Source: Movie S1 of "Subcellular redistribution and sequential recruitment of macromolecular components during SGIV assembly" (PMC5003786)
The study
The authors use a medaka haploid embryonic stem cell line, HX1, stably expressing VP88GFP (SGIV envelope protein VP088 fused to GFP), to follow viral assembly in living infected cells. SGIV is a DNA virus; its viral assembly site (VAS) is a DNA-containing area near the host nucleus.

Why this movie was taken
It is the live time-lapse of VP88GFP-expressing cells (88GFP-HX1) infected with SGIV, filmed from 48 h post infection. Hoechst 33342 (blue) stains DNA, both host nuclei and viral DNA in the VAS; VP88GFP is green. The caption mentions split channels and the text cites parts A and B; the first and last frames of this file show only blue, so it is probably the Hoechst channel alone (unsure). Confocal, 40x water-immersion objective. The text describes about 6 h of continuous imaging; frame interval and scale are not given, and no clock or scale bar is visible in those two frames.

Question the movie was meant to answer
How do the nuclei and the viral DNA at assembly sites behave over time in living infected cells?

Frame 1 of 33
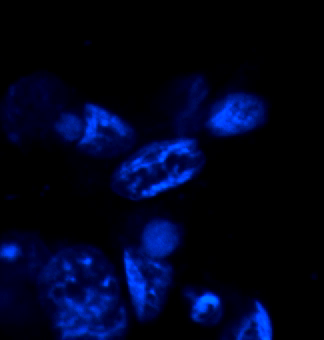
These are fish stem cells two days into infection with SGIV, a large DNA virus, and Hoechst shows where host and viral DNA lie. In iridoviruses studied elsewhere, genome copying begins in the nucleus and continues in the cytoplasm, where viral DNA gathers with capsid and envelope proteins at an assembly site and is packaged into particles. VP88GFP would mark envelope protein but is not visible here, so this movie can follow DNA, not particle formation itself.

The infection already looks advanced, though cells are not in step. Two nuclei each abut a smooth, rounded DNA body lacking the coarse chromatin texture of a nucleus; these are probably assembly sites packed with viral DNA. The nucleus beside the larger body is narrowed and wedge-shaped, with dense chromatin along one side, and its counterpart is also angular, perhaps because the assembly site presses on it. The central oval nucleus has chromatin pushed toward its edges around DNA-poor spaces, whereas a large neighbour keeps a scattered chromatin network and may be less affected. A small, bright, crescent-filled body resembles a condensed, dying nucleus, but one frame cannot prove that. The coming frames can test whether assembly sites grow, move or lose DNA, and whether nuclei deform with them.

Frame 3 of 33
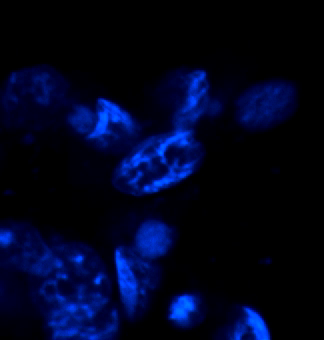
The two viral assembly sites stay tied to their host nuclei as the cells shift. The smaller site and its angular nucleus move together toward the central nucleus, while the larger site and its wedge-shaped nucleus drift the opposite way. The central nucleus barely moves, so this is not whole-field drift. Shared movement supports each pair belonging to one cell; a physical link, perhaps through the cytoskeleton that gathers material beside the nucleus, is only a guess. Neither site clearly grows or loses DNA, so any replication and packaging are too slow, or too balanced, to show yet.

A faint round body now lies beside the elongated upper nucleus and stays there while the neighbouring nucleus moves away, making it a possible third assembly site. That nucleus brightens abruptly as its neighbour dims, more likely from a focus change than a change in DNA content. The small bright nucleus goes from a crescent to a compact clump, consistent with dying chromatin, though rotation could look the same.

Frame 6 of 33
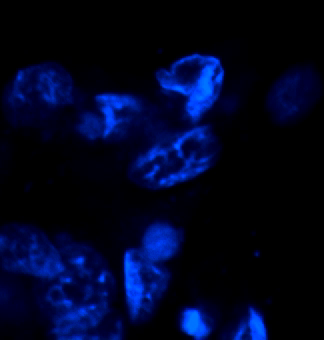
The upper nucleus proves to be much larger than its bright strip suggested: a rim of chromatin now encloses a DNA-poor cavity and ends in a side lobe. It appears in one step and then sharpens, where there was already a faint haze, so the nucleus probably shifted into the focal plane rather than grew. The cavity could be a fold of cytoplasm indenting the nucleus, or an interior whose chromatin has moved to the edge, as in the central nucleus. Lacking Hoechst signal, it is not an obvious viral DNA store.

Both clear assembly sites stay against their nuclei while the cells shift. The smaller one slides along its nucleus, which tilts but keeps its concave face, so the contact is close but not rigid. The larger site keeps its size and even texture, with no sign of net DNA gain or loss. The faint third candidate is fading and remains unconfirmed. The small dying-looking nucleus stays a compact clump throughout, which favours real condensation over rotation.

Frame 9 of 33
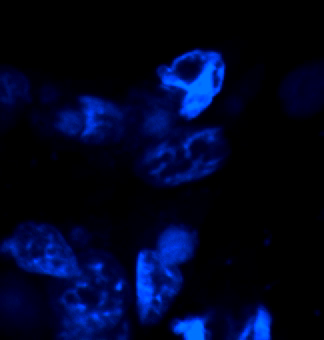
A new viral DNA body becomes recognisable in the cytoplasm beneath the upper nucleus. Frame 6 shows only a faint haze there, and by frame 9 a small round body stands out within it, about one and a half times as bright. It may be an assembly site gathering DNA or one rising into focus; the upper nucleus brightens over the same frames, so the two cannot be separated yet. Another faint round body becomes clearer beside the oval nucleus that has entered at the lower edge of the group.

Both clear assembly sites remain against their nuclei as the cells rearrange. The smaller site and its nucleus now travel away from the central nucleus, reversing their first movement, and the site still sits in the nucleus's concave face, which fits a lasting indentation. The larger pair shifts as a unit, but so do the nuclei beside it, so the whole cell is probably being carried along. This site keeps its size and smooth texture.

Chromatin in the upper nucleus becomes a broader, brighter mass around a sharply bounded cavity, suggesting condensation or a focal shift, while the central nucleus dims. The supposed dying clump gains a side projection, so my earlier view of it as simply compact was too strong.

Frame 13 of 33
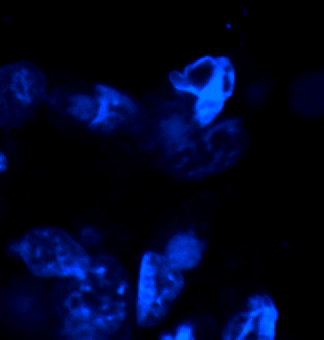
Infected cells are shifting past one another, but the established viral DNA stores hardly change. The larger assembly site follows the upper end of its wedge-shaped nucleus as that nucleus tilts, keeping its size and smooth texture. The smaller site stays cupped in its nucleus's concave face as the pair moves toward the central nucleus, reversing direction again. This repeated back-and-forth looks more like jostling of whole cells than directed transport of viral DNA.

The faint body between the upper and central nuclei keeps close to its place beneath the upper nucleus, while the central nucleus slides under it and their signals overlap. The body therefore more probably belongs to the upper cell. It dips and recovers in brightness and looks more diffuse where it overlaps, so neither fusion nor new viral DNA synthesis is shown. The central nucleus's chromatin fades steadily as that cell probably leaves the focal plane.

The upper nucleus keeps its size and cavity while its side lobe smooths out, which weakens my suggestion of ongoing condensation; it may already have been condensed. The supposed dying clump has mostly left the field, so its fate cannot be followed for now.

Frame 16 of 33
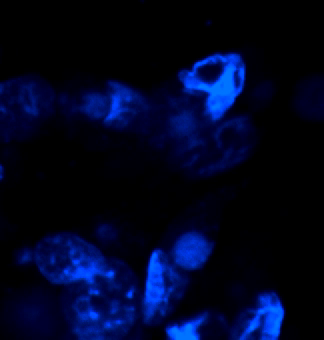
The infected cells now move mostly the same way, so much of this step is probably a shift of the whole field. The lower oval nucleus travels farthest, about twice as far as the large neighbour it touches, so it is also crowding onto that cell. Some of the back-and-forth I called jostling may also have been field drift.

Viral DNA stores still show no clear net gain or loss. The larger assembly site looks rounder and more sharply bounded, while the far side of its nucleus fades and leaves mainly the dense chromatin strip; a tilt through focus could explain both. The smaller site stays in its nucleus's hollow, still edged by an arc of dense chromatin, which supports a real indentation.

The faint body above the lower oval nucleus keeps pace with that nucleus, so it is probably that cell's assembly site. A small DNA body at the nucleus's opposite pole lags, and a gap opens; it could be a nuclear fragment, a separate viral DNA store or part of another cell. The upper nucleus keeps its cavity and dense chromatin, which again argues against rapid ongoing condensation.

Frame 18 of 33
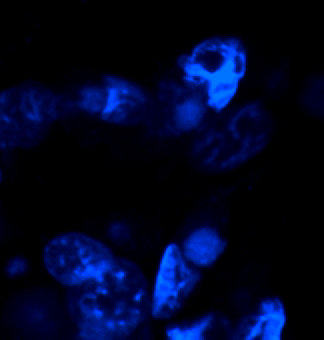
The viral DNA body beneath the upper nucleus stands out more clearly, becoming round and distinctly brighter as the central nucleus slides away from under it. It sits in dim Hoechst haze continuous with the upper cell, which fits an assembly site of that cell. Its signal rises by nearly half while the nucleus beside it brightens only slightly, so focus alone is a less complete explanation than before, although loss of overlap and a change of optical level may still contribute.

The small DNA body beside the lower oval nucleus moves the opposite way from that nucleus, so it is probably a detached fragment or part of another cell. The candidate site above the nucleus still travels with it.

The larger assembly site and its wedge-shaped nucleus move together without clear change in the site's size or texture, and faint cytoplasmic haze beyond the site tapers into a drawn-out process, showing that this cell is still spread. Chromatin on the nucleus's far side is visible again, which favours tilt over loss. The upper nucleus shows a wider, netlike rim and a small new gap near its side lobe, from either rotation or chromatin rearrangement.

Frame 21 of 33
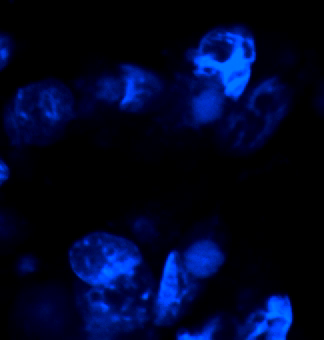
The viral DNA body near the centre is most likely the assembly site of the upper nucleus's cell. It moves with that nucleus and closes on its pointed end while continuing to brighten. The rise is not smooth, because the body dips on the way, so focus contributes; but it outpaces the brightening of the nucleus beside it, which leaves DNA accumulation a real possibility.

The lower oval nucleus slides across its large neighbour, and its candidate assembly site travels with it, strengthening that pairing. The bright patch at the nucleus's inner edge strengthens abruptly in the first step and then spreads as the two overlap. Stacked DNA signal or a new optical level probably contributes, though chromatin redistribution within the nucleus remains possible.

The larger site stays against its wedge-shaped nucleus and keeps its width and brightness, while the nucleus's far half fades again, as in the earlier tilt. The faint cytoplasm beyond this site, drawn out into a long process at first, shortens to a blunt point, so this infected cell is probably starting to retract. The upper nucleus's chromatin-rimmed cavities persist, so this remodelled state is stable here.

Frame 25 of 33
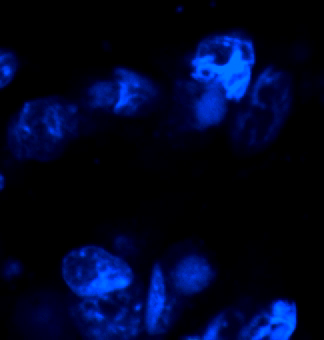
The infected cell with the larger assembly site is rounding up. The faint cytoplasm that tapered away from the site draws in until it forms an even, rounded rim around it, while the site and its wedge-shaped nucleus still move as a pair but a narrow dark gap widens between them. The nucleus thins to its dense chromatin strip and the site's texture becomes more mottled. Rounding is a common response of infected cells and could lift or turn both bodies, so the site's slight dimming does not by itself show loss of viral DNA.

The assembly site assigned to the upper nucleus lies closer beneath that nucleus's pointed end and becomes slightly elongated, perhaps squeezed between neighbours, which supports the pairing.

In the lower oval nucleus, dense chromatin stays bright along the inner border and gains a smooth edge, while the large neighbour shows no matching change. This favours chromatin within that nucleus over the stacked signal I proposed. Its faint candidate site travels farther than the nucleus does, so that pairing is less certain than I said. The upper nucleus keeps its main cavity, while a small DNA-poor hole becomes clearer in its side lobe, through rotation or local chromatin rearrangement.

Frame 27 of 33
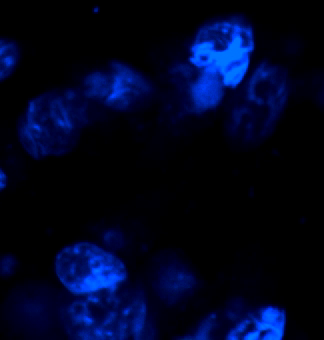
The larger assembly site loses about half of its Hoechst signal within two frames, in the cell that has just rounded up. Its wedge-shaped nucleus disappears over the same steps, leaving a faint arc against the large neighbour, and both travel farther than the lower oval nucleus does. The touching nuclei keep their brightness and sharpness, so the whole field has not lost focus. Host and viral DNA fading together fits this cell's contents moving out of the optical section. Yet the round rim of cytoplasm is still in view and small bright specks emerge where the site was smooth, so breakdown, packaging or dispersal of its viral DNA, perhaps in a dying cell, is a real alternative.

In the upper cell, the assembly site keeps its brightness and its distance beneath the nucleus, with faint signal bridging them. This supports their pairing but does not show DNA passing between them.

The lower oval nucleus's dense chromatin becomes more broken and netlike, so it is either a loose mesh seen at a new level or rearranging. Its candidate site moves with it again, partly restoring that pairing.

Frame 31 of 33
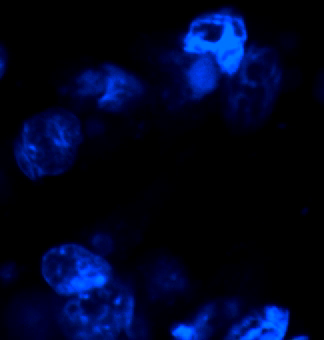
Two assembly sites now follow opposite courses. The upper cell's site stays bright and discrete beside its nucleus, while the larger site, now a dim round patch, keeps its outline but stays faint and speckled after a further small loss of signal. The patch can be followed continuously from the smooth site, so it is the same body or the same cell seen at another level. Its sharp specks suggest that viral or host DNA remains there in small clumps, but whether the rest was packaged, released, degraded or moved out of focus cannot be told.

In the upper cell the signal bridging site and nucleus weakens and a dim seam appears as the site becomes slightly rounder. That bridge was therefore probably overlap or blur, not a lasting connection.

In the upper nucleus, fine threads clear from the main cavity early on, then its edge sharpens, while the small hole in the side lobe narrows to a slit. Chromatin may be packing toward the rim, but a nucleus rotating through the focal plane would look similar.

The smaller site remains with its angular nucleus as a round neighbouring nucleus moves away. A faint body appears in the widening space and could be another assembly site.

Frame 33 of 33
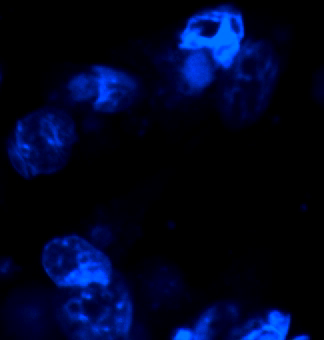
The infected cells end the movie with different viral DNA stores. Two clear sites remain beside their nuclei, but the larger one has dwindled to a dim, speckled patch at about a quarter of its original signal, with its wedge-shaped nucleus no longer recognisable. It fades further here while the neighbouring nuclei stay bright, so this is local to that cell; real loss of viral DNA and departure from the optical section remain the two readings.

The smaller site and its angular nucleus shift and brighten together, so focus explains this better than new DNA does. Dense chromatin still lines the nucleus's hollow facing the site, as at the start, which supports lasting indentation; whether the site pushes or the nucleus deforms first is not shown. In the upper cell, site and nucleus travel as a unit, and the remodelled chromatin keeps its cavities.

The lower oval nucleus moves away from its large neighbour, whose position barely changes, and its faint candidate site follows, strengthening that pairing. Its dense chromatin now ends in a flattened, slightly notched border at the contact, mostly in the last step, suggesting mechanical deformation or a new optical level. Hoechst alone cannot show whether virions were being assembled at any of these sites.

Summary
SGIV-infected cells keep DNA in two places: the host nucleus and a compact body beside it, probably the viral assembly site. In SGIV-infected grouper cells, viral DNA and proteins concentrate at such a site, which expands and pushes the nucleus aside (PMC4698634). Infection is already advanced when filming starts at 48 h, and the 33 frames probably span about 6 h, although no clock confirms this.

Three sites behave differently. The smaller stays in its nucleus's hollow from frame 1 to 33. A second is absent as a discrete body at frame 6, appears beneath the upper nucleus by frame 9, brightens until about frame 26 and then stays bright. The larger is steady to about frame 22. Its cell then draws in a tapered process and rounds up (frames 19 to 26), and the site loses most of its signal from frame 25 to 29, ending as a dim patch with specks at about a quarter of its starting signal. Its wedge-shaped nucleus vanishes at the same time. No site divides or fuses.

The upper nucleus keeps its chromatin-rimmed cavities from about frame 6. Dense chromatin on one side of the lower oval nucleus is faint by frame 13, strengthens abruptly at frame 19 and persists. Cells shift and tilt throughout.

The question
The caption describes formation and disappearance of assembly sites, and this movie shows one candidate for each. The upper cell's site (frames 6 to 33) fits formation: its peak signal nearly doubles after frame 9, more than its nucleus brightens. The larger site (frames 22 to 33) fits disappearance: neighbouring nuclei stay bright and sharp, so the loss is local to that cell. Neither is proven, because one optical section cannot separate DNA gain or loss from bodies moving through focus, and the larger site's nucleus disappears with it.

Nuclei remain angular, indented or internally remodelled, and none is clearly seen dividing. The starting deformation is already present, so its onset is missed. Without the VP88GFP signal, viral identity, envelope protein recruitment and virion assembly cannot be judged.

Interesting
First, the larger site fades just after its cell rounds up, and its nucleus is lost with it. The cell may be dying and releasing or degrading viral DNA, or rounding may have lifted its contents out of the section. The cytoplasmic rim and sharp specks that remain favour real change, but confidence is low to moderate. Z-stacks with VP88GFP and a membrane-integrity dye would decide.

Second, the smaller site's nucleus keeps dense chromatin along the hollow facing the site (frames 1 to 33). The site may press on the nucleus, as electron microscopy of SGIV-infected cells suggests (PMC4698634). I am fairly sure of the indentation but not of its cause. Lamin and viral DNA labelling in 3D from early infection, with cytoskeletal drugs, would test it.

Third, the upper cell's site brightens without clearly widening, so DNA may become denser there through replication or gathering. Confidence is moderate at best. Volumetric imaging, a pulse of labelled nucleotide and inhibition of viral DNA synthesis would test it. The oval nucleus's one-sided chromatin is weaker evidence of remodelling, because its sharpest change comes in a single step as it slides over a neighbour.

